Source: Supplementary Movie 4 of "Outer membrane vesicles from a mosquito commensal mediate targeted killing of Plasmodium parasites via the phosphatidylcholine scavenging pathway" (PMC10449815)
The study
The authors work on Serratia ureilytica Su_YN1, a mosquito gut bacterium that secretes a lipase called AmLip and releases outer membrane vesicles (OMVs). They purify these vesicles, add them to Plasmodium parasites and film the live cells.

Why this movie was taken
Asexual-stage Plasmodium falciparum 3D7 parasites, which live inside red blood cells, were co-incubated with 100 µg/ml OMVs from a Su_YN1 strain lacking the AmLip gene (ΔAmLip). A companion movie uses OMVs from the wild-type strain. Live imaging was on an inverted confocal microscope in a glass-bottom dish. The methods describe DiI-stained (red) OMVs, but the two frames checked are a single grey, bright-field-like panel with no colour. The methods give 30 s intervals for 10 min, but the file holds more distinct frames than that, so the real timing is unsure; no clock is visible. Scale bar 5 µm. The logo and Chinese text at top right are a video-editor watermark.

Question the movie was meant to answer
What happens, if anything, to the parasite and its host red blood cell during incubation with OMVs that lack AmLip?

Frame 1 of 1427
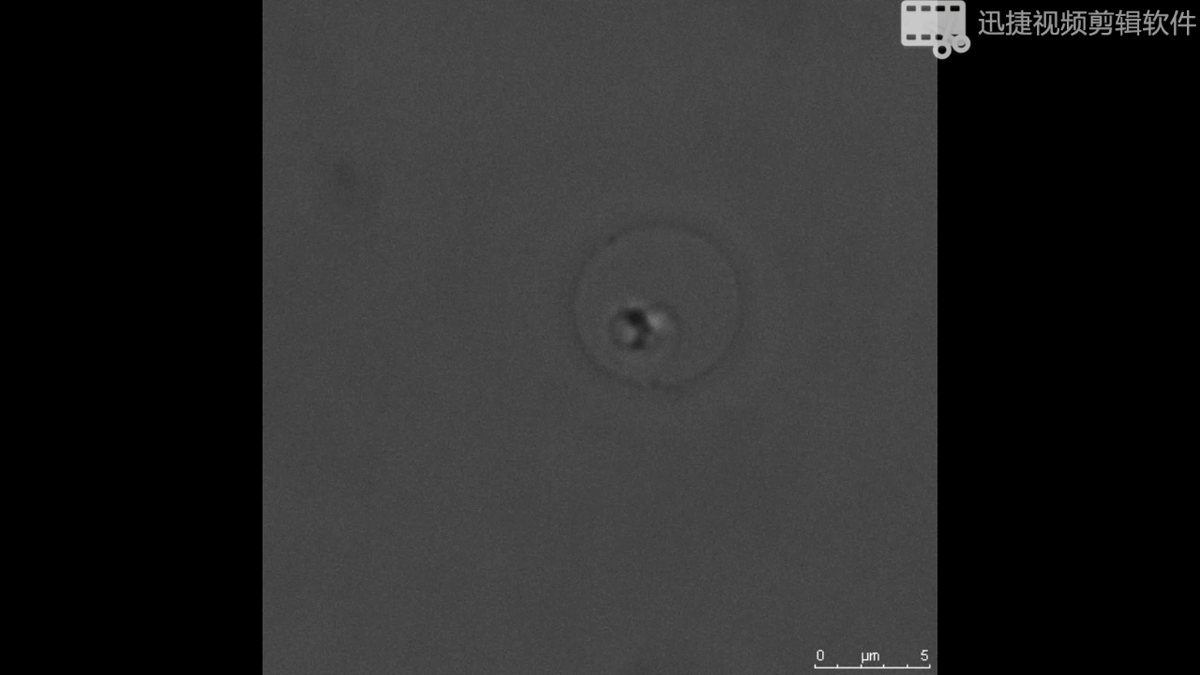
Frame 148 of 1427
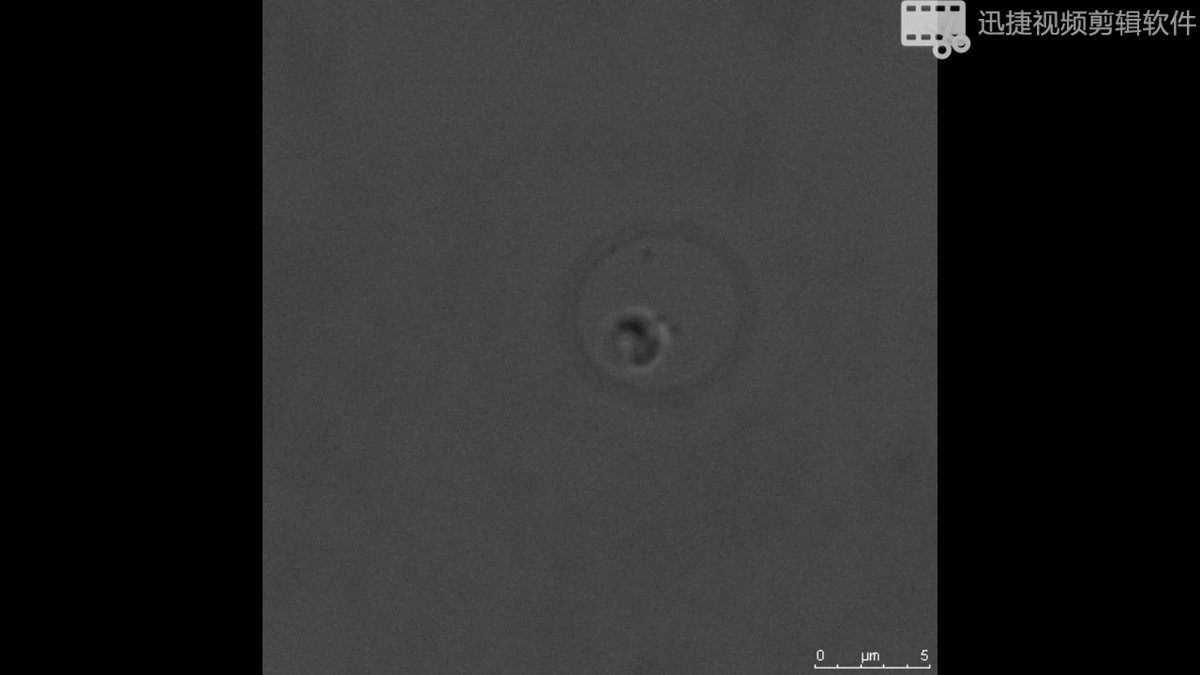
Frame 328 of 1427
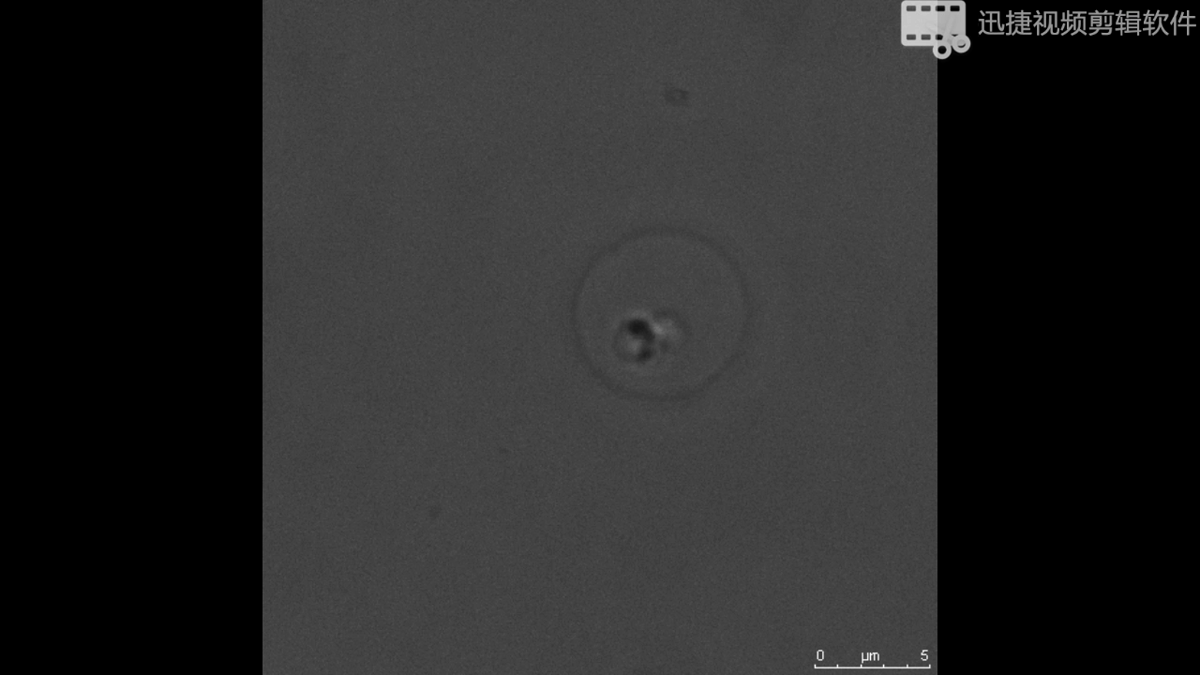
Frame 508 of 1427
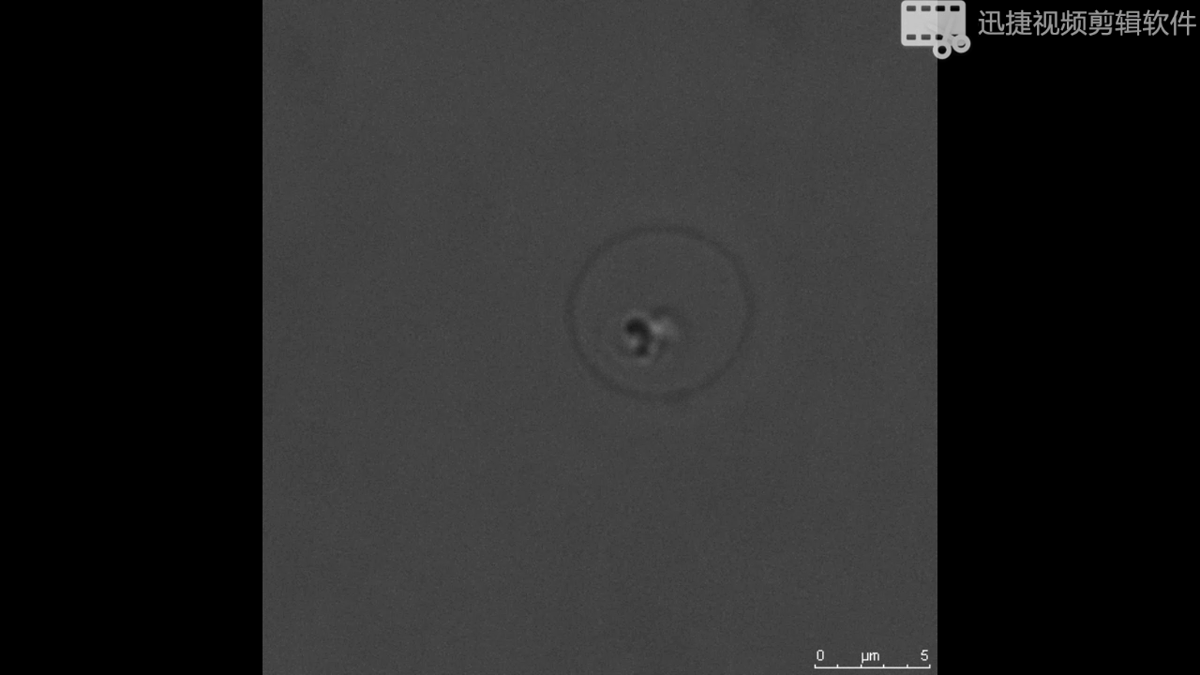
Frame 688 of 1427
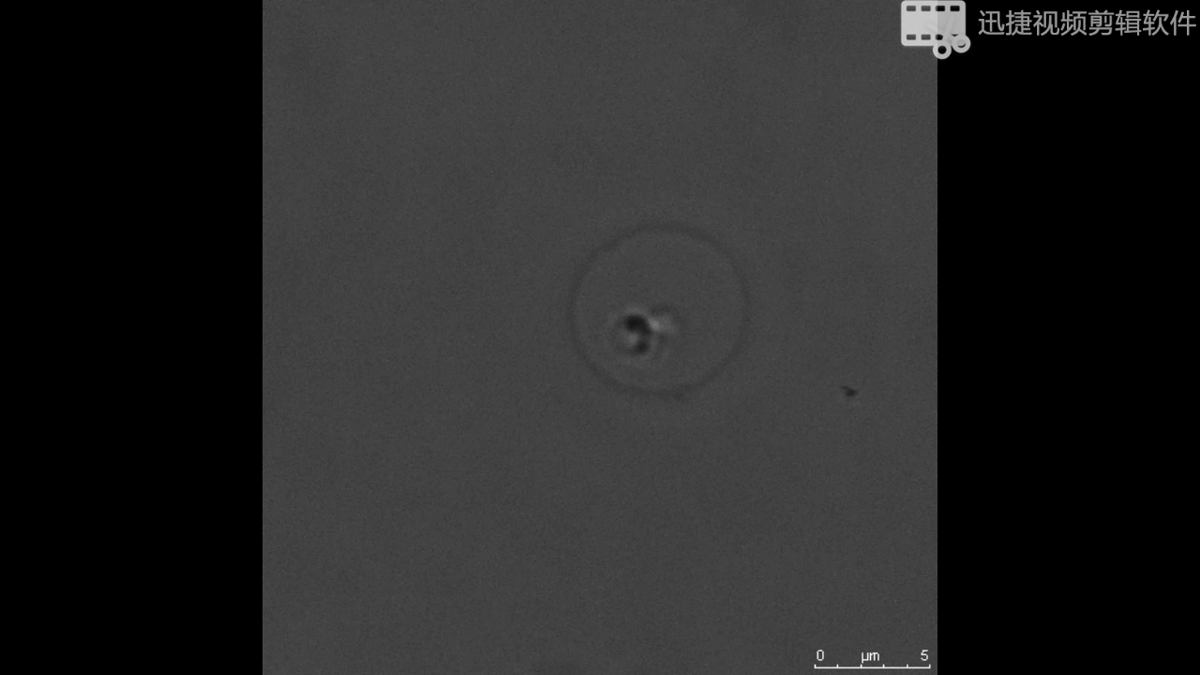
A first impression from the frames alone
Probable haemozoin grains keep one arrangement and orientation for the whole film. Seen: whenever the core is sharp (for example frames 1, 82, 326, 508, 693, 815) the grains form a similar curved cluster with the same orientation beside the pale lobe, while free particles nearby move within a few frames. Established: haemozoin crystals often move vigorously inside the food vacuole of living trophozoites. Inference: the crystals are packed or immobilised, as in a late-stage pigment clump, a residual body or a dying parasite. This matters because the host's survival could be mistaken for parasite survival.

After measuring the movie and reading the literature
Parasite's dark core stays still throughout film
In the one malaria parasite filmed with lipase-free bacterial vesicles, the dark core kept one orientation and much the same shape apart from focus changes, but whether it is packed pigment, and whether the parasite is healthy or dying, was not tested.

The decisive tests are missing. There is no untreated infected cell under the same optics, no polarised light and no viability dye, so neither the nature of the dark core nor the parasite's health can be decided. What follows concerns 1 of 1 cell in one movie.

The stillness itself is seen. Sharp frames match frame 1 at r = 0.90-0.98 within about 6 degrees, and late frames match one another at about 0.96-0.98. Chained rotation ranged over no more than 12 degrees in 5 of 5 windows, while a synthetic rotation was fully recovered. The film is not frozen: it has 398 distinct frames, and debris moves by micrometres between them. Shape changes, strongest around frames 150-300, go with focus; orientation cannot be measured in the worst of those frames.

Within 3 focus-stable windows no dominant independent grain mode was found. Artificial jitter of one lobe was separable at about 90 nm, marginal at about 45 nm and invisible at about 20 nm; the rest of the core was not given this test. Three measurements go the other way. Residuals remain above background in 3 of 3 windows, the core wobbles more than the rim, and raw frame-pair residuals exceed those of Movie 3's collapsed cell. The fair claim is therefore no large independent movement of the tested lobe, not no movement.

Movie 3, with wild-type vesicles, is the only comparable film. Its lower core turned about 160 degrees while its host floated and became fixed about when the host blistered. Its spots also lack evident grain motion, but no jitter control was run there and early frames are out of focus. Stillness thus cannot be tied to damage, to health or to missing AmLip.

The source says lipase-free vesicles enter but do not lyse parasites, citing this movie; the pixels agree for this cell. Fig. 4 and Supplementary Fig. 11 show no pigment dynamics. Methods give 30 s intervals, which 398 frames contradict, so speeds cannot be stated.

The likeliest reading, about 55%, is ordinary packed or confined pigment in an unlysed parasite. A small refractile parasite, a dying one, or motion below sensitivity remain open. The caution that an unlysed cell is not proof of a living parasite is sound logic, but nothing here shows death. The nearest opened paper only discusses thermal crystal motion in magnetic fields. What is left as new is a description of one still core, of low interest.

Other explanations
1) Dying or arrested parasite with immobilised pigment (about 15%; untested). For: stillness. Against: no blistering or shrinkage of the host in 1 of 1 film; but the core is already still at frame 1, so an effect before filming is possible.
2) Refractile body of a small early parasite, or an optical phase pattern, not a pigment cluster (about 20%; untested). For: small size, pale centre in a dark arc, bright lobe, focus-dependent form. Against: dark at every focus.
3) Real crystal motion below sensitivity or blurred by frame time or compression (about 10%). For: residual excess in 3 of 3 windows, 0.5 px jitter not separable, only one lobe given the injected test. Against: 2 px jitter of that lobe was separable; passing debris was detected.
4) Frozen or spliced frames (<1%). Against: 398 distinct frames, moving debris, changing focus.

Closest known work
Nearest opened: PMC5934852 (matching passage). Same: it discusses random thermal motion of haemozoin crystals in parasites and links an imposed rotating field to parasite death. Different: the passage discusses growth in magnetic fields and does not measure untreated crystal motion by film. Left as new: only the description of one still core in one KO-OMV-treated cell.
PMC10449815 (opened, source): same film, reports no lysis.
PMC3464159, PMC10974218, PMC2814047, PMC2518119 (opened by keyword): no matching passage on motion. PMC3564835: food vacuole among released parts at egress only.
PMC11192761, PMC6859308: seen in search, not opened.
That pigment moves in live trophozoites and packs in schizonts is field knowledge here; seven searches (36 include egress and related terms) found no paper measuring it.

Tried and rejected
Raw frame-pair residuals of 1.4-2 times background could look like grain motion; shape and focus modes removed part, not all, and left no dominant mode. Masked-rim tracking could be biased by its fixed mask and was replaced by gradient fitting; core wobble still exceeded rim wobble. The first debris detector locked onto the watermark, redone in a check. One rotation run failed from a bad starting point, redone; one script ran out of memory, redone in a check. Red-cell inside/outside brightness 1.01-1.02 cannot show whether haemoglobin was kept.

